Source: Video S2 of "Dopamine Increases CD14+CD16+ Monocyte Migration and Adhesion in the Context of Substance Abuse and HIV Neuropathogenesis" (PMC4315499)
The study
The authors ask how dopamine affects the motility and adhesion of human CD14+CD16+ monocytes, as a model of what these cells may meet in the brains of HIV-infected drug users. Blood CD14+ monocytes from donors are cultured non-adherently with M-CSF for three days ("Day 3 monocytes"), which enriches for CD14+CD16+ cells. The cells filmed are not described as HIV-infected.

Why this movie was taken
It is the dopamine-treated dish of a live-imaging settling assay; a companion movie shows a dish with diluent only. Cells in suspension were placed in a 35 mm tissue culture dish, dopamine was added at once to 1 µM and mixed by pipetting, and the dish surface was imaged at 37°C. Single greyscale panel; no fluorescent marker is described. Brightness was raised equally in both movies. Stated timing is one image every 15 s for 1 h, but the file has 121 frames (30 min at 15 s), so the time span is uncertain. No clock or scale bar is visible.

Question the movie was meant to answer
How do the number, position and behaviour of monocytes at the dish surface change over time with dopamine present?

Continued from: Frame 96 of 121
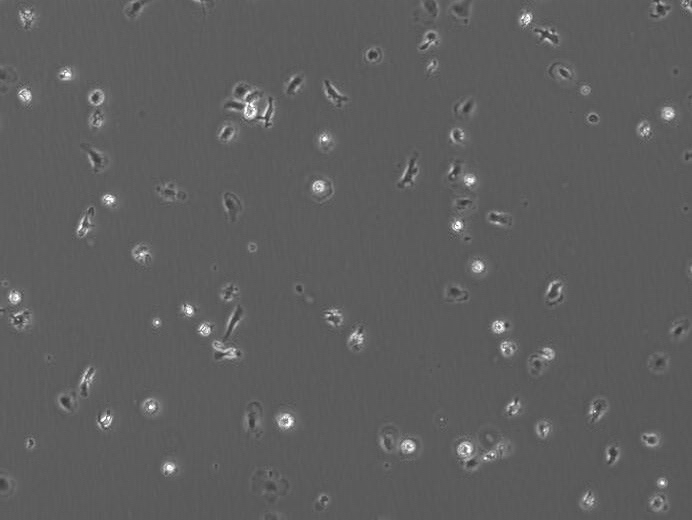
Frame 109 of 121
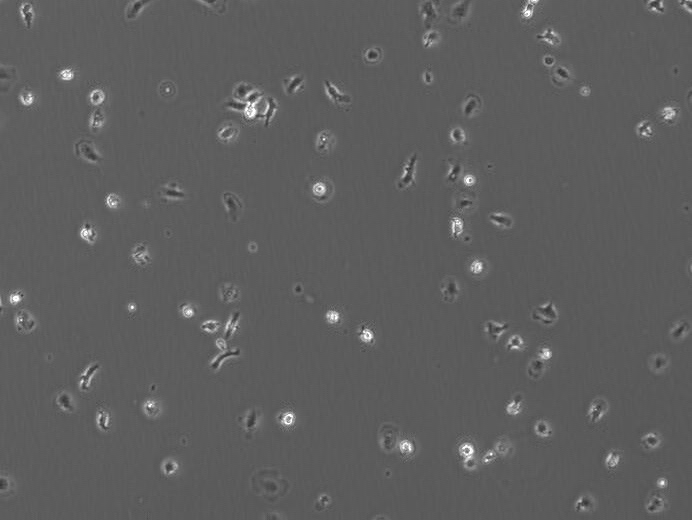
Contraction and respreading continue together among the monocytes, while the crawler in the right mid-field now migrates persistently. It became angular early, then crept steadily farther down the field by about a body width, probably by actin-led advance with myosin-driven rear retraction. Two bright neighbours below it flattened into dark, pointed shapes about midway through, whereas the long cell at left and two ragged cells near centre drew back into compact bodies early. These opposite changes nearby suggest cell-by-cell shifts in grip and contractility.

Contact has mixed outcomes. The small body beside the bar-shaped cell overlapped it briefly, came clear again and stayed beside it while the bar bent and swung, modestly favouring adhesion, though obstruction could hold it too. The small dark body drifting in the upper right reached a spread cell, slid along its side over several frames and continued up-left. The small bright body in the lower left kept a similar leftward course, consistent with residual flow for both. A defocused ring shows that a late arrival is still suspended. Dopamine's contribution remains unresolved.

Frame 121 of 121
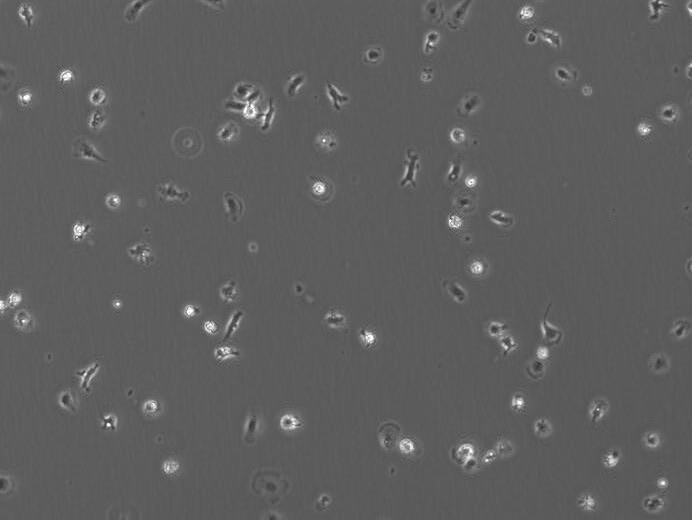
The monocytes end the movie still cycling between grip and contraction, and the long-followed crawler in the right mid-field shows migration most plainly. It stretched, then moved its body farther down the field by about a body width, leaving a long thin tail behind. An actin-driven front probably advanced while adhesions held the rear, which has not yet let go.

Elsewhere a bright compact cell just below centre flattened late, and two neighbours near the right edge swapped states, one spreading as the other rounded. The bar-shaped cell drew in toward one end, and its small companion can no longer be told apart from it in the last two frames. It overlapped the bar before and came clear again, so overlap is the likelier reading, though engulfment cannot be excluded.

A suspended cell swept rapidly left and slightly up. The small body in the lower left crept nearly the same way, supporting residual flow; the upper-right one took a steeper course before lodging against a ragged cell.

Overall, delivery gave way to spreading, then partial rounding and reversible polarity with little net travel. Dopamine's contribution requires the diluent movie.

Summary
Human monocytes reach the plastic passively, then grip, spread and polarise through what are probably integrin adhesions, actin protrusion and myosin contraction. Times assume 15 s per frame; double them if the film spans 1 h. Sharp cells rose from about thirty (frame 1) to sixty (frame 6, 1.25 min) and eighty (frame 13, 3 min), then only slowly to between 85 and 90. Sedimentation and convection delivered them: suspended cells shared one drift, slowing near the floor. Rapid extensions began on landing, but many withdrew. Lasting spreading was clear by frames 11–13 and widest around frame 30 (about 7 min), when only about half the cells kept a bright, rounded core. Rounding then regained ground: about four fifths had such a core by frame 121, while fixed debris kept its brightness, so focus drift is not the cause. Front-rear shapes appeared by frame 22 and the first sustained crawling by frame 37. One cell in the right mid-field accounts for most of the clear crawling; it moved, rounded up, restarted and ended with a long tail. Small round bodies instead followed a residual flow whose sideways direction had reversed by about frame 40.

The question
Partly answered. With dopamine present, monocyte number at the surface rose quickly and nearly levelled off, which may simply mean suspended cells ran out. Positions were set first by drift (frames 2–13); afterwards most cells stayed put: from frame 52 to 121, continuously tracked cells ended a median of about a quarter of a body width from where they began, and about 2% moved a full body width. Behaviour went from round, through spreading, to partial rounding with reversible polarity and limited crawling. The companion diluent dish shows the same sequence: about thirty cells at first, about forty by frame 13 and just under fifty at the end, with spreading, long tails, later rounding and similarly small displacements. These behaviours therefore do not need dopamine. The dopamine dish gained more cells, but one field each, with unknown density and flow, cannot credit the drug. Matched density, replicates and a wash test are needed; staying in place does not prove adhesion strength.

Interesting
1. Some monocytes seem to hold without wide spreading. One in the upper left stayed rounded and almost unmoved from frame 1 to 121 while its neighbour flattened; it only became slightly oval, with a darker core and a brief blunt projection around frames 22–37. This could reflect subset, receptor level or viability. The observation is fairly sure, the cause unknown. Test: stain afterwards for CD14, CD16, dopamine receptors and a death marker; wash to measure attachment.

2. Spreading reverses in most cells after frame 30: of 51 cells followed to the end, 34 brightened toward rounding and 9 dimmed, while neighbours could still change oppositely. The diluent dish shows the trend too (17 of 27 brightened, 2 dimmed), so it is not specific to dopamine. Rapidly remodelled, resorbed protrusions are known in human monocytes on planar surfaces (PMC4848558). Confidence is high for reversibility, low for mechanism. Test: image actin, myosin and active integrins; inhibit ROCK or block integrins.

3. A small companion became indistinguishable from a contracting bar-shaped cell in the last two frames. It had overlapped the bar before and come clear, so overlap is likelier than engulfment, which remains a low-confidence guess. Test: label cells in two dyes, image in three dimensions, and add a phagocytosis inhibitor.

